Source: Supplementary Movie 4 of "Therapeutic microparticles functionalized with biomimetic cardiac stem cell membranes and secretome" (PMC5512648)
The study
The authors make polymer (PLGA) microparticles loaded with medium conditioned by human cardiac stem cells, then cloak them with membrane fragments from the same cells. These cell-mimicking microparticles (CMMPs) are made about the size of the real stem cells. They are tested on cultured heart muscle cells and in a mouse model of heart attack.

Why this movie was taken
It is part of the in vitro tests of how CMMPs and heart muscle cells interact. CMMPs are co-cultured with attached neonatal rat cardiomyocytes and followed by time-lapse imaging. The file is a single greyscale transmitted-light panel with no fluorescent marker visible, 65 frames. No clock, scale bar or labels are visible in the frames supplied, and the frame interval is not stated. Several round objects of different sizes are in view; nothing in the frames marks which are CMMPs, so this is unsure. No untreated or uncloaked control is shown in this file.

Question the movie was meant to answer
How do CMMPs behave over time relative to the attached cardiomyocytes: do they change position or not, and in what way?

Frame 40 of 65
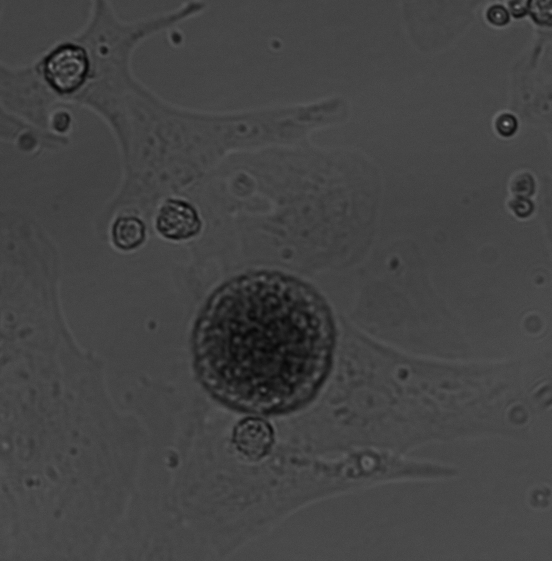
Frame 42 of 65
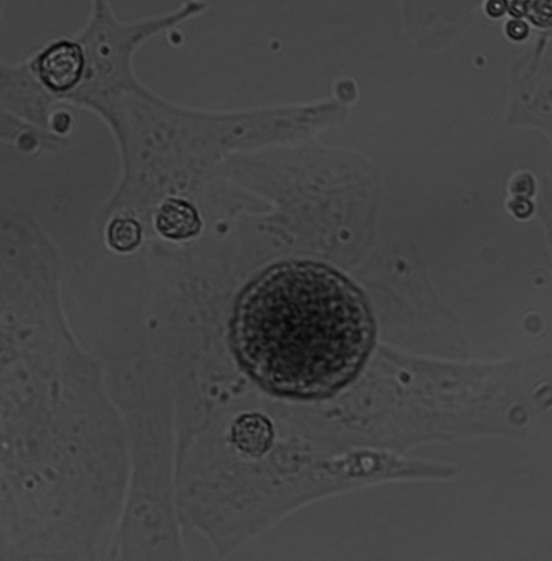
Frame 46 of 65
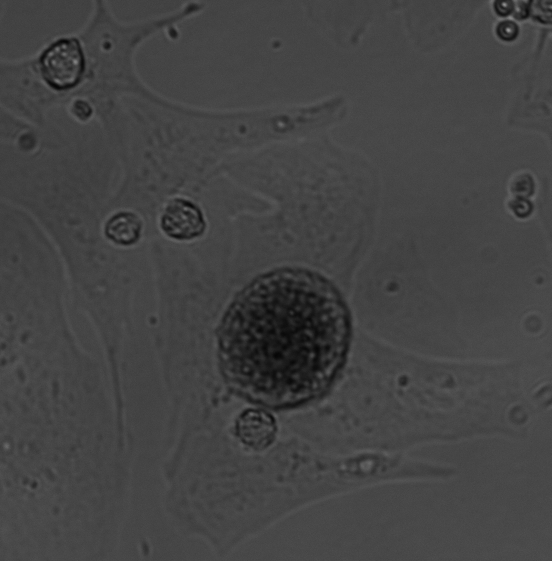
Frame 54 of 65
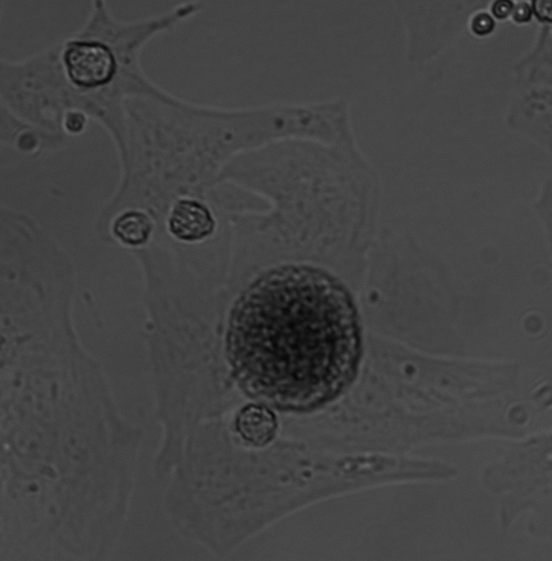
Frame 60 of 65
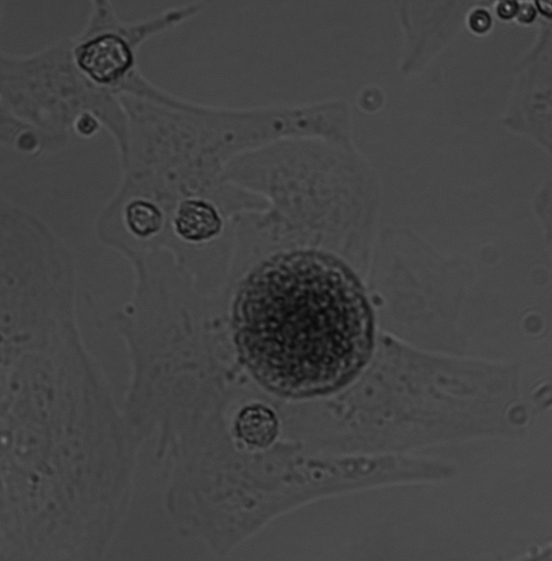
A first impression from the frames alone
A migrating cell overruns a long-stationary pair and carries it away. Seen: the pair stays still from about frame 9 to 48, outlasting the visits of free bodies beside it. A thin cell front reaches it by frame 50, the pair changes orientation, and at 52 it sits close against the granular body of the travelling cell before both leave by 54. The pair's long stillness and the timing make cell carriage very likely. Inference: a motile cell can strip objects that ordinary local flow did not dislodge, a route by which particles or debris may be redistributed. Cargo transport by amoebae is known, but the cell type and the pair's identity are unknown here.

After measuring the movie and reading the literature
Crawling cell sweeps up long-resting debris
In one event, a fast-crawling cell reaches two small bodies that had rested in one place for most of the movie, and they move with it until both are out of view, as crawling cells are already known to do with loose particles.

The mechanism cannot be tested here: there are no z sections or labels, and the event spans four frames. The count is one pair and one cell, with no repeat in three other movies that show little migration.

Within that limit the event is real. Two small bodies, one ring-like and one granular, rest near the right edge from the first frame. After an early sample drift, 39 of 39 steps over frames 10-49 are 1.4 px or less, while free bodies come and go beside them.

A thin cell with a scalloped front enters from the top at frame 46. At 49 the front is beside the pair, still unmoved; at 50 it has passed, and the pair has turned over and shifted 22 px. Steps of 34 and 60 px follow, and the distance to the granular body falls from 180 to 116, 62 and 14 px. The ring brightens from 79 to 83, 89 and 117 with focus elsewhere steady; it reached similar values when the whole sample's focus differed, so its height probably changed. Pair and cell are both out of view at 53, one frame earlier than the reader wrote.

Some measurements narrow the claim. The pair's early steps are not parallel with the body (cosine 0.12, 0.64; only the last is 1.00), and it never moves towards the body in the laboratory frame. The body catches up. Displacement by the cell is therefore well supported; a ride on the upper surface with rearward flow is one reading among pushing, dragging and early engulfment. Two of two other free resting specks in the path are also gone after the pass, though their carriage was not followed. The free chain at the path's edge and two specks inside a neighbouring cell stay. Three marks I had used as fixed references belong to the camera and were dropped; a neighbouring-cell speck and the spindle region remain as sample controls.

The source paper treats this movie only as travel of the large particle. Fig. 3h ends at +10 h, which by eye falls well before this event; neither supplement mentions it.

Biologically it is ordinary. Dictyostelium cells carry off particles in 24 of 44 contacts (PMC6364505), and motile cells clear settled beads (PMC2195451). What is left is one unplanned example with larger bodies of unknown identity. It says nothing direct about CMMPs, but it is a reminder that passing cells can relocate objects in this assay.

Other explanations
1. Local current or free drift, about 3%. For: early direction differs from that of the body. Against: visiting free bodies came and went without moving it, first motion coincides with the front, and the last step matches the body.
2. Stage shift, splice or missing frames, under 1%. Against: frame differences are steady; spindle region under 1 px; neighbouring-cell speck 2 px or less.
3. Pushing, rolling or dragging without firm adhesion, about 25%; still displacement by the cell. For: member order flips, non-parallel early steps. Against: the front passes well beyond the pair by frame 50, so the leading edge does not bulldoze it.
4. Early engulfment, about 15%. For: pair ends beside the granular body at changed height. Against: both members keep separate outlines at frame 52. Needs z.
5. The pair moves itself, about 2%. Against: still for 39 of 39 steps.

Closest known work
Nearest: PMC6364505 (opened in passages): Dictyostelium cells collide with microparticles and drag them along in 24 of 44 contacts. Same: pick-up and hauling of a resting body. Differs: amoeba, planned beads, larger count.
PMC2195451 (opened in passages): phagokinetic tracks; motile cells of many types clear firmly settled 340 nm beads; cites Albrecht-Buehler 1977. Same: clearing of bodies that do not detach on their own.
PMC5299216 (opened in passages): a bead on the 3T3 lamellipodium moves towards the nucleus. Rearward motion in our event is seen only relative to the cell.
PMC5691206 (opened in passages): aggregates clear microparticles; single cells 'vacuum-clean' nanoparticles.
PMC8306806 (abstract opening only): cardiac myofibroblasts with macrophage-like function; cell type untested here.
Left as new: one unplanned example in a neonatal cardiomyocyte culture with larger bodies of unknown identity.

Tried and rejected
Stage drift, splice and focus change as causes: rejected. Recurrence in Movies 1-3: none, little migration there. Rearward transport in the laboratory frame: came out negative. Three ring or edge marks used earlier as fixed references proved to be camera-fixed and were dropped. Also dropped: template tracking of the rotating pair after 49, one control template that jumped, long-range spindle shifts. Cell margins at the lower right in frames 53-55 cannot be tied to the carrier. Three searches gave no closer match.

